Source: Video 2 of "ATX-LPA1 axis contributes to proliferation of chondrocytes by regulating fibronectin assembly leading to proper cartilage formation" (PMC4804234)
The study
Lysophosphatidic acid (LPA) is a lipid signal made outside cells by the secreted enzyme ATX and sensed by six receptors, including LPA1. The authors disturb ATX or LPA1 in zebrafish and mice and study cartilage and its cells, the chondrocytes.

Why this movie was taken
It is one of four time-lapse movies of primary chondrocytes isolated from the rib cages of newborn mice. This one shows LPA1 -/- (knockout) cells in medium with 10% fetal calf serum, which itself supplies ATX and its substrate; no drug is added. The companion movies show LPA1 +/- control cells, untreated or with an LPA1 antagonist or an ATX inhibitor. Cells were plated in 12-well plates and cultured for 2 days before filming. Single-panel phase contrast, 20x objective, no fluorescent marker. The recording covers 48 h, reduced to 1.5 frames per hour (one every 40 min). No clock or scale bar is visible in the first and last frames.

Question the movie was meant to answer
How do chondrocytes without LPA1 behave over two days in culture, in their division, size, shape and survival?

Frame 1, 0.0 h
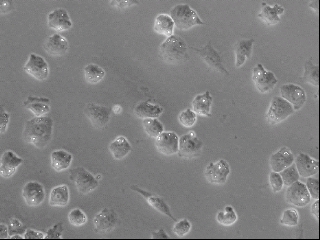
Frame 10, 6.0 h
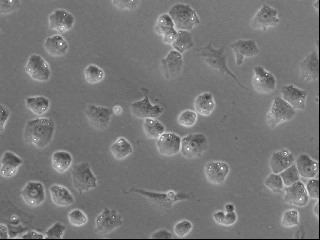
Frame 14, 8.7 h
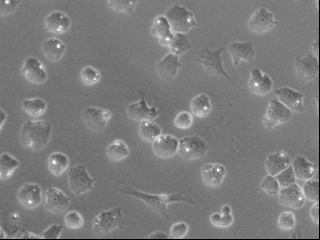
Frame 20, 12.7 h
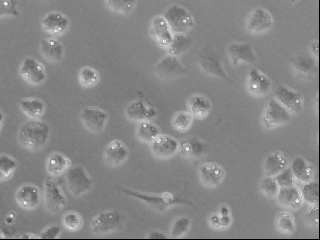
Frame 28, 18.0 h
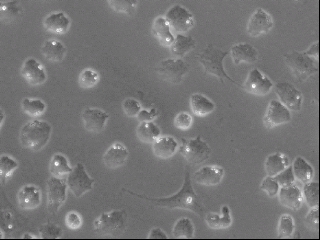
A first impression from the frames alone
Possible uncounted mitosis in the first hour, almost simultaneous with a touching neighbour's, ending as a doublet that never opens. Seen: this is the brightest cell in its cluster at 0 h. It is blebbed and still brighter at 0.7-1.3 h, then less bright and two-lobed by about 2.7 h, with granules in both lobes. It keeps a smooth dumbbell outline to 48 h. The flat cell it touches becomes two bodies by 0.7 h. Established: rounding, surface blebbing around cytokinesis, then dimming is the normal mitotic sequence. Inference: the blebbing I left open as early death or faulty division may have been ordinary late mitosis. If so, two touching cells divided within about an hour of each other, perhaps because they were sisters with matched cycles. Unlike most later daughters, the two lobes never respread into separate cells, so late abscission failure or regression into a binucleate cell remains possible.

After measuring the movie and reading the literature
Bright cell probably lengthened; only its neighbour divided
Early in this film of knockout cartilage cells a flat cell divides, but the bright cell touching it was never seen to split: it stayed one body for two hours and then stretched into a bean shape with no visible boundary between its ends.

The claim joins two cells, and they come apart on inspection. What cannot be tested comes first: nuclei and midbodies are not visible, frames are 40 minutes apart, and there is one candidate cell.

The flat cell did divide. It is one spread body in the first frame and two compact bodies in the next; together they are smaller than the parent and then respread. There is no stage jump or splice. Another cell does the same between frames 41 and 42, and the paper's Fig. S3c puts M phase in knockout cells near 32 minutes.

The bright cell was not seen to divide. It is bright and rough-surfaced in frames 1 to 3, then dims. Its length of brightness does not settle the matter: daughters in Videos 1 and 3 stay bright for three to four frames, although two divisions in this film are bright for only one or two. What differs is that in four of four other divisions two bodies appear by the first or second bright frame, while this cell is one body for at least four frames. In frame 1 it seems to hold one ring-shaped nucleus, a reading, not a measurement. Its two granules are already present in frame 1 at steady spacing. It lengthens at about 3.3 h, with a small lobe beside the new daughter.

Touching pairs show a bright seam. In five pairs (four seen dividing) it measured 26 to 73 grey levels in 18 of 18 frames; in this cell 6 to 17 in 12 of 12; in five undivided cells 1 to 21. The margin is narrow, and the candidate's value rises briefly at frames 6 to 10 before falling, which a failed cleavage could also give. The outline ends smoother, as a bean rather than a dumbbell. Bright round cells need not be dividing: one in this field stays bright over ten hours and respreads, and Fig. 4d shows such knockout cells.

Long-lived doublets are not peculiar to the knockout: Videos 1 and 3 each have one.

I conclude that one cell divided and the other changed shape (about 70%); that its neighbour's retraction made room is inference. Failed cytokinesis stays possible (about 15%) and would fit known adhesion-dependent abscission. With one mitosis shown of two proposed, the synchrony argument falls. The figures and passages read do not discuss this cell. A nuclear stain or the original 5-10 minute frames would settle it.

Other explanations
1. Bright cell entered or was finishing mitosis and failed cytokinesis, leaving one possibly binucleate cell: about 15%. For: blebbing, post-mitotic-like dimming, brief seam rise at f6-f10 then loss. Against: one body f1-f4, nucleus-like ring at f1. Needs a nuclear stain; cannot be run.
2. Normal division with daughters overlying one another, seam hidden: about 9%. For: small lower crescent at f33-f40. Against: very unequal lobes, no seam in 12 of 12 frames, granule spacing unchanged to f5.
3. Two cells already overlapping before 0 h: about 4%. Against: nearly circular f1 outline, one ring. Earlier frames do not exist in the file.
4. Stress or early death that recovered, as a separate account: about 2%; it survives to 48 h.
Flat cell as two overlapping cells sliding apart: about 7%; daughters are smaller than the parent and then respread.
Sister synchrony: unsupported; only 1 of the 2 proposed mitoses is shown and kinship is unknown.

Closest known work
Nearest opened: PMC3741384 (passages): unattached mitotic cells persist as dumbbell doublets with midbodies; on re-attachment some lose the constriction and become binucleate. Same proposed fate; differs in having midbody markers and confirmed mitosis. 
PMC4571092 (passages): fibroblasts on soft matrix fail abscission and become binucleate; cites beta1-integrin and profilin-1 work on chondrocyte cytokinesis. 
PMC4804234 (source): same cells; normal M-phase length and poor spreading in KO.
PMC13473582 (passages): correlated sister division times reported since the 1950s.
PMC218082 and PMC2683706 (the cited chondrocyte papers): tried, unavailable. PMC3742740, PMC5058720: search openings only.
Left as new: nothing shown; one division and one shape change, both ordinary.

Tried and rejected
'Bright too long for mitosis': my earlier argument, withdrawn as a standalone test because 2 of 4 measured divisions stay bright for 3-4 frames. Automatic outline: snapped to granules, not used; replaced by hand traces. Granule-to-granule profile: swamped by granules. First seam test used few, hand-placed axes, and one undivided reading there reached 27, close to pairs (33-72); repeated with jitter and more cells. Stage jump or splice: none. Early defocus: sharpness steady at 35-37 in f1-f6. Knockout-specific doublets: doublets exist in Videos 1 and 3.

